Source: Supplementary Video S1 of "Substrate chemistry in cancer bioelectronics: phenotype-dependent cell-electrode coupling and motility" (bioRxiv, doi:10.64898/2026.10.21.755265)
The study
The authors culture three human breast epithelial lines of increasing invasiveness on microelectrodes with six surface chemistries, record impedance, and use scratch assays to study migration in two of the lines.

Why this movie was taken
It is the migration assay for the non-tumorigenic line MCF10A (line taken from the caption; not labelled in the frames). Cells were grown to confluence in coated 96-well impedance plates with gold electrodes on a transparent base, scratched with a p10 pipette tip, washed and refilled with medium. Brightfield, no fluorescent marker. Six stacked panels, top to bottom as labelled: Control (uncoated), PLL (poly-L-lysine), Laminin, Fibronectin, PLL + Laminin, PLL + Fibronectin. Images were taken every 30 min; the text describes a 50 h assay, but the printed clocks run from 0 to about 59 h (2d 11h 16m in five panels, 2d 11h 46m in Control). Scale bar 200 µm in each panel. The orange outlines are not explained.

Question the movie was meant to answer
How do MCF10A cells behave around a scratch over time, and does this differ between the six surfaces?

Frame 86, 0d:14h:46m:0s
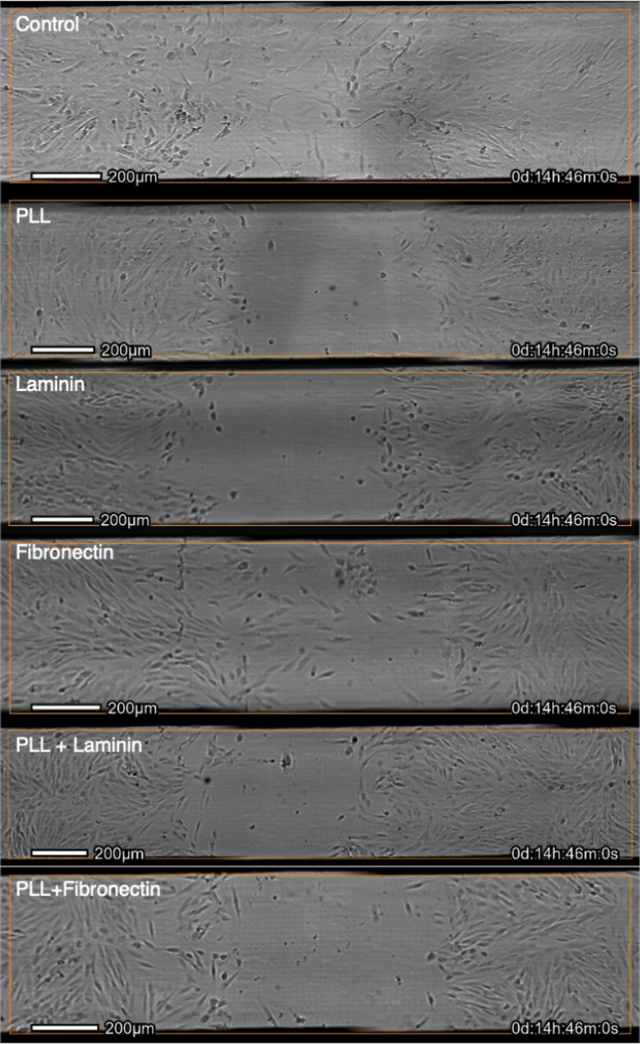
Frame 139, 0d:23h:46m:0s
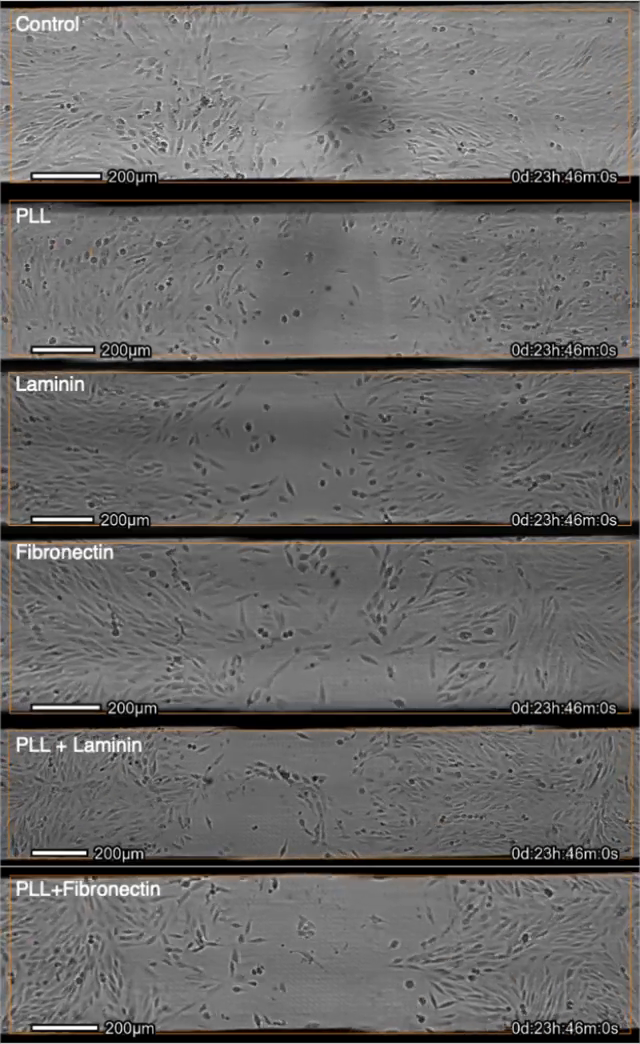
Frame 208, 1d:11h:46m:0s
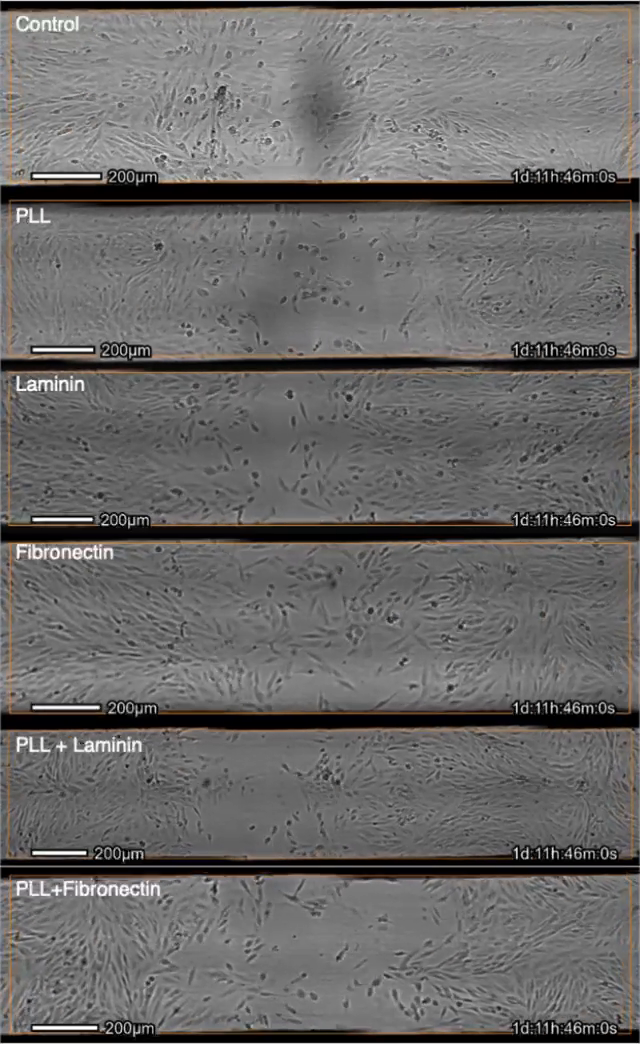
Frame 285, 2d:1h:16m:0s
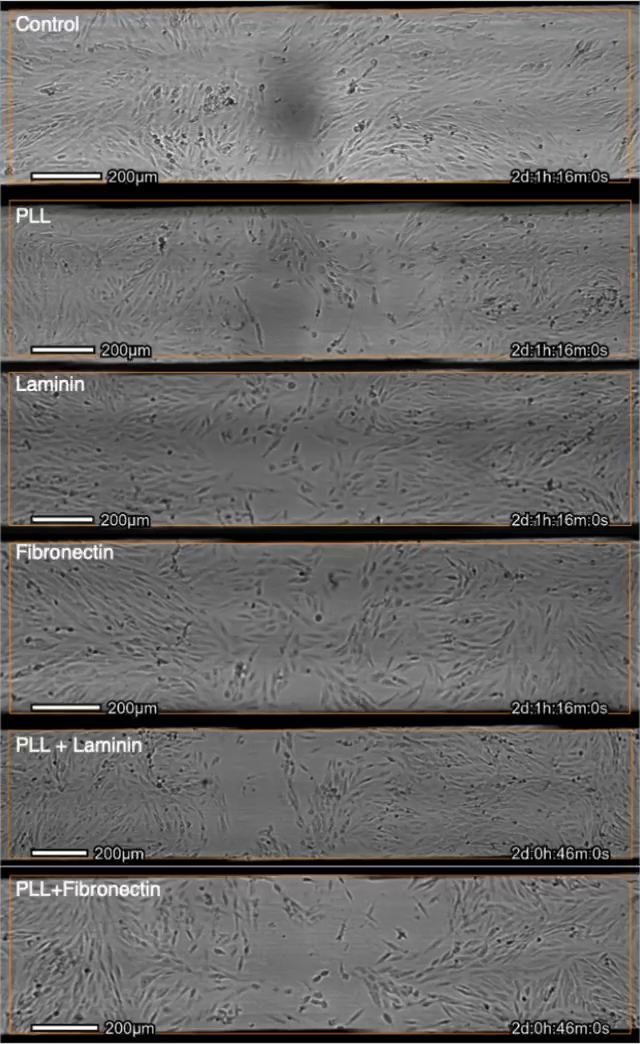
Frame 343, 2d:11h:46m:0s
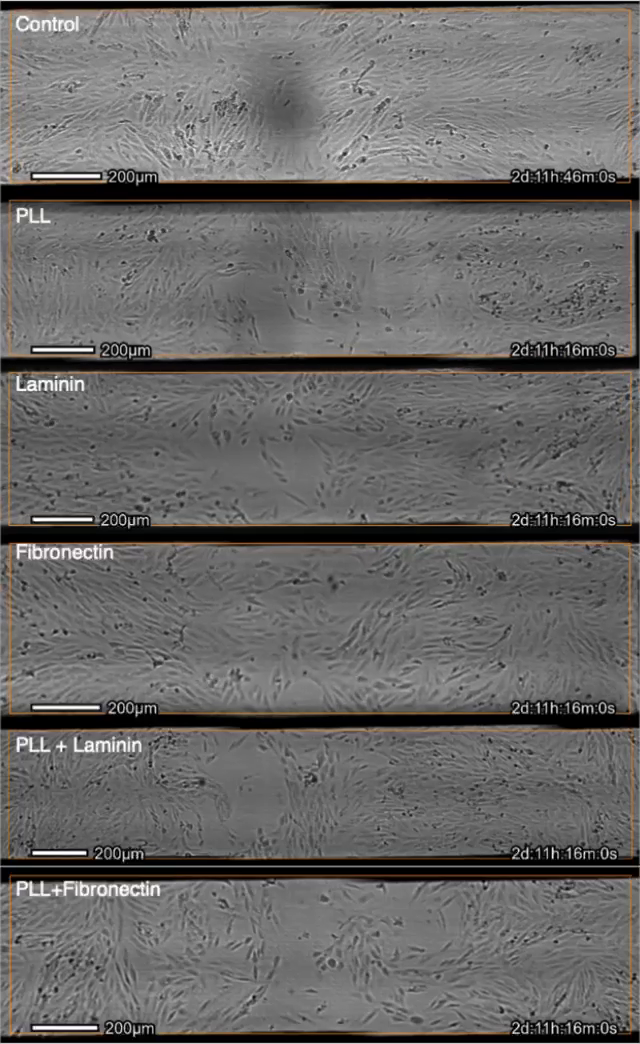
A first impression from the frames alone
Multicellular strands bridge, snap, recoil as one body, then re-extend along the wound instead of across it. Frames: by about 24 h a chain from the near sheet and a stream from the far sheet meet in an arc. It breaks within about 2 h and compacts into a cluster drawn some 160 µm to the far sheet by 36 h. It later sends out strands parallel to the wound, facing a band of about 200 µm that is still nearly bare at 59 h. Inference: cell-cell tension beats weak substrate grip, and the same tension along the edge turns cells parallel to it, so cohesion would oppose closure. Retraction of a cohesive cluster is also unexpected if the cells are mainly solitary migrators. One well only.

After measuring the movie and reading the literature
Cell bridge across a scratch forms, breaks, retracts
In one scratch well coated with poly-lysine and laminin, one chain of cells bridged the gap at about 23 hours, came away from one side within half an hour, balled up and shifted about 170 µm to the other side over about 10 hours; why it broke is not known.

Stated first: the cause cannot be tested in this movie. There is one event, in one of six wells, with no replicate, no force or junction data, and 30 min sampling.

The event itself is real. In the PLL + Laminin well the sheets advance until about 19 h, leaving a median bare band near 200 µm. A chain of some eight to ten elongated cells (by eye) from the near sheet joins a far-sheet stream at 23.3 h. Half an hour later its near end is free. It shortens, its cells round up, and by 25-26 h it is a compact ball joined to the far stream. After stage jitter is removed, the dark mass shifts about 177 µm toward the far sheet by 34.3 h and stops. It loosens on the way, so it is a single body mainly in the first hours. A thread stays on the substrate. From about 45 h the far margin lies along the wound (-0.19 to -0.29 at 50-59 h, against about +0.4 in most of the sheet behind); the near margin does so only at times. A band of about 150-220 µm stays mostly bare to the end.

The first reader proposed that cell-cell tension beats grip and that edge tension opposes closure. Group gathering fits a linked, contractile chain. But 17 µm/h is no faster than crawling, and closure was flat at 19-24 h, some twenty hours before the far margin turned parallel.

The count of dark rounded cells rises in six of six wells between 18-21 and 27-30 h, and in this well the rise brackets the break. Some round cells become pairs, as in division (not counted). Rounding may therefore have loosened a thin anchor. Several results speak against giving this much weight: five wells show the rise with no break seen in sampled frames; closure here stalled before the rise; Control and Laminin rise mainly later; PLL has no separate peak; counts stay high late while closure edges up; image contrast rises in the same window; an earlier counter showed no rise here. I put it at about one in three.

A substrate cause for the bare band also stays open: parallel strands recur at nearly one near-side position, though the only faint line found matches neither margin.

The paper plots only closure and tracks (Fig. 5; Fig. 2; text and supplement). The nearest work opened, on sheets closing non-adherent gaps by tension, covers the principle; de-adhesion in mitotic rounding is also known. What is left is a single instance of this sequence. Labels deserve a check: cells called non-tumorigenic look spindle-shaped here. The useful next step is replicate wells at two-minute intervals with a nuclear marker and a myosin inhibitor.

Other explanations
1) Reader's account: intrinsic tension beats grip, and edge tension turns cells parallel and opposes closure. FOR: a linked group gathers toward one side; far margin is parallel late. AGAINST: no force, junction or myosin data; closure was flat from 19 h, far margin clearly parallel only from about 45 h, while closure had risen slightly, so the parallel turn did not start the stall. Published mean curves flatten for other coatings too. About 45% for the tension part without a rounding trigger (overlaps the preferred reading), 15% for cohesion causing the open band.
2) Scraped or altered substrate in the band. FOR: thin parallel strands recur near x 222-235 px at 21.8, 30.3 and about 50-59 h; faint vertical line at x = 270 px at 2-11 h. AGAINST: the chain and an early leading object crossed the band; the line matches neither margin. About 30% as a contributor.
3) Active walking of the cluster toward neighbours: 17 µm/h permits it. About 35%.
4) Pull by unseen cells above and below the roughly 490 µm window: not excluded.
5) Drift, focus or repeated-frame artefact: fixed debris excludes drift as the cause of the motion; below 3%.
6) Line identity: cells labelled MCF10A look spindle-shaped, S2 cells like a packed sheet with rolled cut edges. An impression only, untested; it bears on what is 'unexpected'.

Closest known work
Nearest opened: PMC4309897 (passages). Keratinocyte sheets close non-adherent gaps by contraction of multicellular cables; it cites earlier suspended epithelial bridges over ECM-free regions (Vedula 2014, not opened). Same: tension through linked cells where grip is poor. Differs: there tension closes the gap; here one chain parts and the gap stays open.
PMC7614879 (passages): mitotic rounding involves partial de-adhesion with retraction fibres, studied in MCF10A. Differs: single divisions, no strand or wound.
Not opened, abstract openings only: PMC7132200 (junctions lowered in mitotic rounding, Drosophila), PMC3167843 (sheet retraction shows tension), PMC4902125 (cadherins in mesenchymal streams).
Left as new: only this particular sequence on PLL + laminin, seen once. Ten searches returned no match, which is weak evidence of absence.

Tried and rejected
Whole-sheet registration disagreed with debris by up to 10 px and was rejected. First dark-cell counter was swamped by label and debris in this panel (baseline about 25, no rise detected) and was replaced by a roundness-based one with label rows excluded; only the second shows the rise here. The second uses a per-panel threshold and was not validated against hand counts. Scratch-line test: faint line at 270 px, matches no margin; not decisive, as it resolved no clear line in PLL + Fibronectin. Parallel alignment as unique to this margin: rejected; other wells reach -0.13 to -0.22 near mid-gap and PLL + Fibronectin -0.47 inside the near sheet. Rounding as the cause of the closure plateau: rejected for this well, wrong order. Elastic recoil: not measurable at 30 min. Two clock values repeat; the time axis allows for them.

